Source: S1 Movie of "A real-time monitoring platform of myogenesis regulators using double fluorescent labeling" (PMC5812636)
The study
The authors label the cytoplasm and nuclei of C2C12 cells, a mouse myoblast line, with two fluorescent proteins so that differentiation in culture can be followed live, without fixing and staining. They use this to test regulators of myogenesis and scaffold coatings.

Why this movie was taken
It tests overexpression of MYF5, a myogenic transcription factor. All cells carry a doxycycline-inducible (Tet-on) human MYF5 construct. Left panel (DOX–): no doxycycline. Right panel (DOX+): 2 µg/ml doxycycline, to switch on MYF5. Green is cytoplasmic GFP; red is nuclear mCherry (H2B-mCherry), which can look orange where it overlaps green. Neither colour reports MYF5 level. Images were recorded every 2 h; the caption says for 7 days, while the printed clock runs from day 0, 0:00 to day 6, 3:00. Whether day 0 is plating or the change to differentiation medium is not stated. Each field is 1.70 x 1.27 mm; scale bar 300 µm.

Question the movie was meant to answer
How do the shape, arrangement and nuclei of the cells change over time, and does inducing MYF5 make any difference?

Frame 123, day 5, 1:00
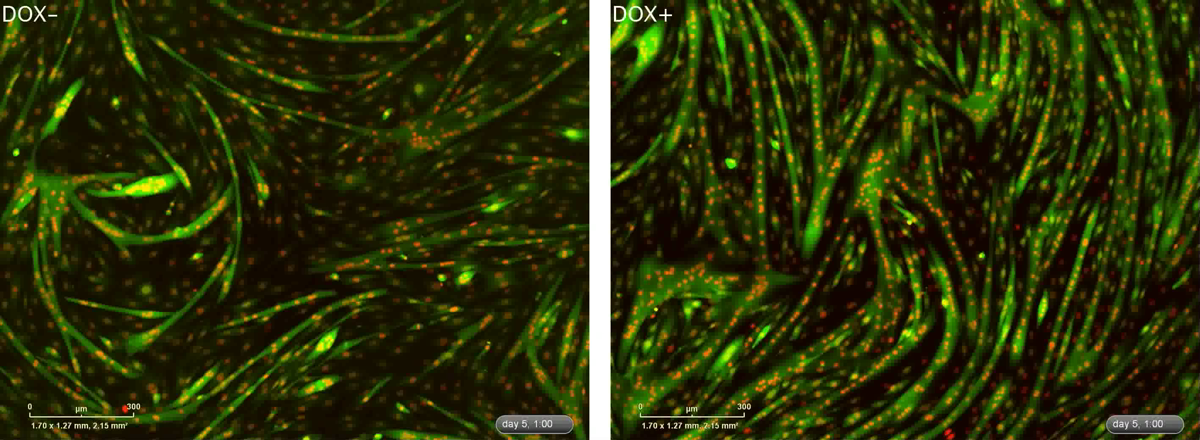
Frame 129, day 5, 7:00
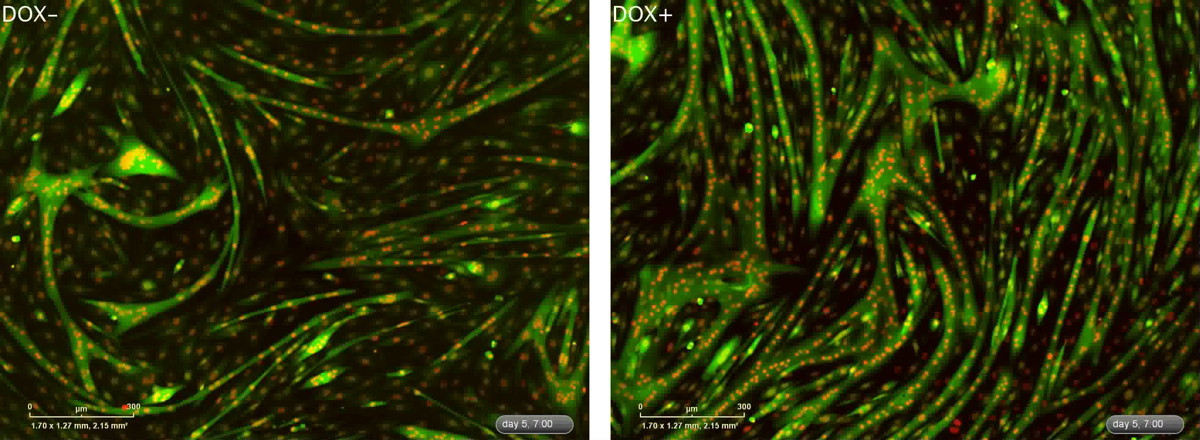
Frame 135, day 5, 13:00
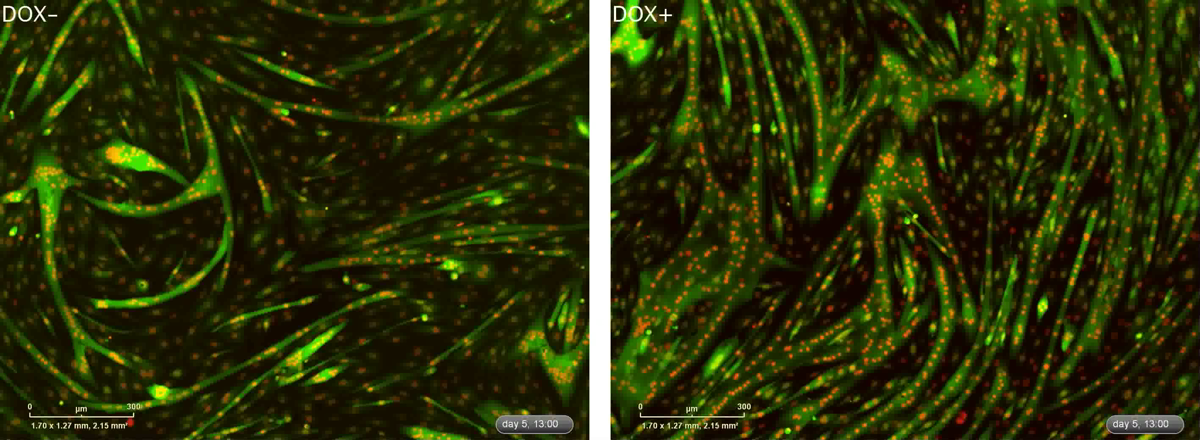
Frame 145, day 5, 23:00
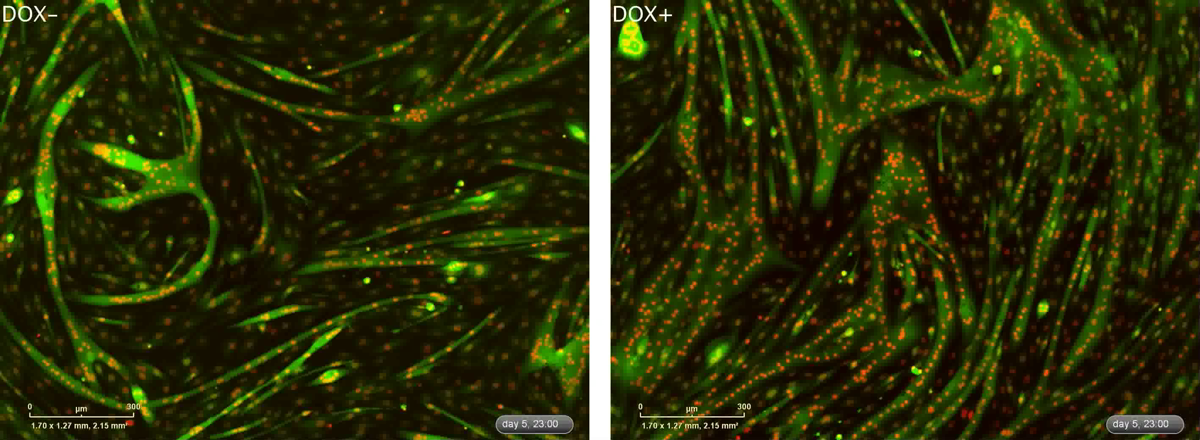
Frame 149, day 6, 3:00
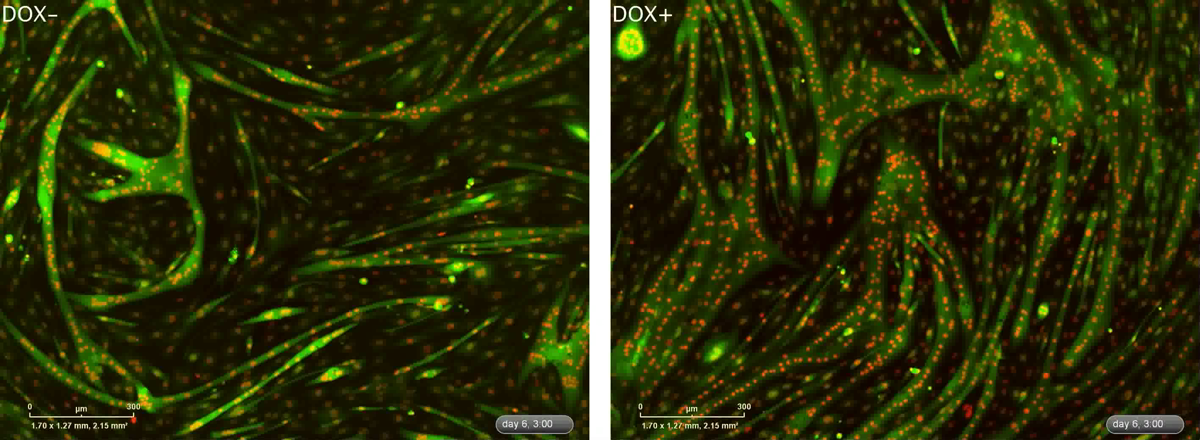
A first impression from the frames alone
DOX+ myotubes turn into broad nucleated sheets at several separate sites within about half a day. Seen: after about two days in which most DOX+ tubes stayed narrow and aligned, three separate regions broaden into wide bodies with scattered nuclei, mostly between day 5, 7:00 and day 5, 17:00. The lower sheet had a small precursor from day 4. The DOX– field does not show this at the same clock time. Known: myotubes normally stay tubular because of polarised cytoskeleton and alignment. Inference: near-synchrony at distant sites suggests a shared trigger rather than independent chance fusions, such as loss of tension or adhesion across the layer, exhausted medium, onset of contraction, or a maturity threshold for lateral fusion. The notes describe the sheets but not their near-synchrony.

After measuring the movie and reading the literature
Touching muscle tubes broaden into multinucleated sheets
In one field of MYF5-induced mouse muscle cells, tubes at four junctions or bends came together late in the movie into broad bodies with scattered nuclei, at times spread over most of a day rather than all at once, while the one uninduced field made only small versions.

Two things cannot be tested here and limit every conclusion. All cells carry the same green label, so membrane fusion cannot be shown; and there is one field per condition, so a MYF5 effect cannot be shown.

What is seen is real. At four of four examined places in the DOX+ field, narrow muscle tubes end as broad bodies with scattered nuclei. At the lower left, a window ringed by tubes fills in. The share of the DOX+ field in bodies wider than about 65 um rises from 0.06 at frame 107 to 0.20 at frame 149, against 0.01 to 0.03 in DOX-, while focus is steady.

The near-synchrony is weak. Half-rise falls at frames 123, 131, 131 and 139, a spread of about 16 hours; the arch is badly timed. Broad nodes already stand at or beside these places on days 3 and 4, and wide area rose and fell once before the claimed window. DOX- makes small versions too. Mean motion shows no burst. Four neighbouring sites in one well, changing within a day, do not call for a shared trigger; a loose maturity window stays possible.

The explanation I favour is that existing tubes join sideways where they meet or bend, and that DOX+ shows more of it because it has more tubes. Some results go against a simple version. Inscribed width does not rise cleanly at the lower left and arch. Bright nuclei per site change little, but this cannot exclude recruitment of single cells: the same count does not rise during the main fusion period, and the arch gains nuclei within green, 43 to 62. I therefore do not claim that sheets only reuse nuclei already in tubes. Brightness falls in DOX+ late on, and may reflect thinning or display scaling.

The source paper reports only that MYF5 induction raises and speeds fusion. It does not describe sheets, though its Fig 1E shows a broad branched tube in ordinary labelled cells. Medium was changed every 2-3 days at unstated times. Joining of multinucleated tubes into large branched bodies is known from live imaging (PMC7854756), and thick myosac-like tubes occur in wild-type cultures (PMC7408620). What is left as new is one field with late, staggered broadening at four sites. Two-colour mixed cultures in replicate wells, with feeding times recorded, would test fusion, timing and MYF5 dependence.

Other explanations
1. Sharp shared trigger (loss of tension or adhesion, exhausted medium, contraction onset). For: all four sites progress during day 4-5; DOX+ bright green falls at 133-141. Against: 16 h spread, earlier nodes, no field-wide motion burst in mean flow (1.8-2.2 px per 2 h), though a brief local event between frames could be missed and that flow measure had no positive control. Feeding every 2-3 days, times unstated, so feeding is untested. 0.1; a loose maturity window, compatible with the best explanation, 0.35.
2. Recruitment of myoblasts into the sheets. For: cells inside the S1 window are covered or absorbed; S2 in-green bright nuclei rise 43 to 62. Against: little net change at S1, S3, S4, but the test is insensitive. 0.3 as an important contributor.
3. Overlap or close packing without fusion. For: low resolution, one focal plane. Against: steady focus, scattered sharp nuclei, windows fill evenly. 0.2.
4. Flattening or partial detachment of single tubes. For: green dims as bodies widen. Against: several tubes visibly enter each body. 0.15 alone.
5. MYF5-specific change in fusion. For: more in DOX+. Against: same kind in DOX-, one field each, more tubes in DOX+ beforehand; no doxycycline-only control described. 0.15.
6. Display scaling. Area rise at three thresholds and nuclear layout argue against it as the whole cause; below 0.05.

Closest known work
Nearest: PMC7854756 (passages opened): live imaging shows multinucleated mouse myotubes fusing together; TGF-beta inhibition makes this commoner and gives large, branched, aberrant syncytia. Same: joining of multinucleated tubes into large branched bodies. Differs: primary cells, drug-driven, fusion followed with two colours. Left as new here: only the late, staggered broadening at four sites in one MYF5-induced C2C12 field.
PMC7854724 (passages opened): over-fusion when TGF-beta is blocked, C2C12 screen and chick embryo; no late sheets in the passages read.
PMC7408620 (passages opened): thick myosac-like myotubes with misaligned central nuclei, about 14% in wild-type and 35% in myosin VI-null primary cultures on day 10; isolated sacs up to about 30 um, no time-lapse of joining.
PMC8693863 (passages opened): hyperfusion after ERK1/2 inhibition, growth mainly by myoblast-to-myotube fusion, a route not excluded here.
PMC3251523 (opened): nothing relevant found.
PMC5344230 (abstract only): giant sacs of myonuclei and collapse of tubes with oncogenic Met.

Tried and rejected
Conserved nuclei as proof against recruitment: withdrawn, because the positive control failed and local recruits stay in the box. Alignment-defect origin: not significant in DOX+; in DOX- defects lay nearer than a uniform null (p 0.001-0.03) but were not significantly inside wide bodies, and that null ignores clustering of tubes on the left, so neither for nor against. Mean flow showed no burst but would miss a brief local event. Absolute-threshold inscribed width does not rise cleanly at S1 and S2. Script in a check returned nothing and was not used.

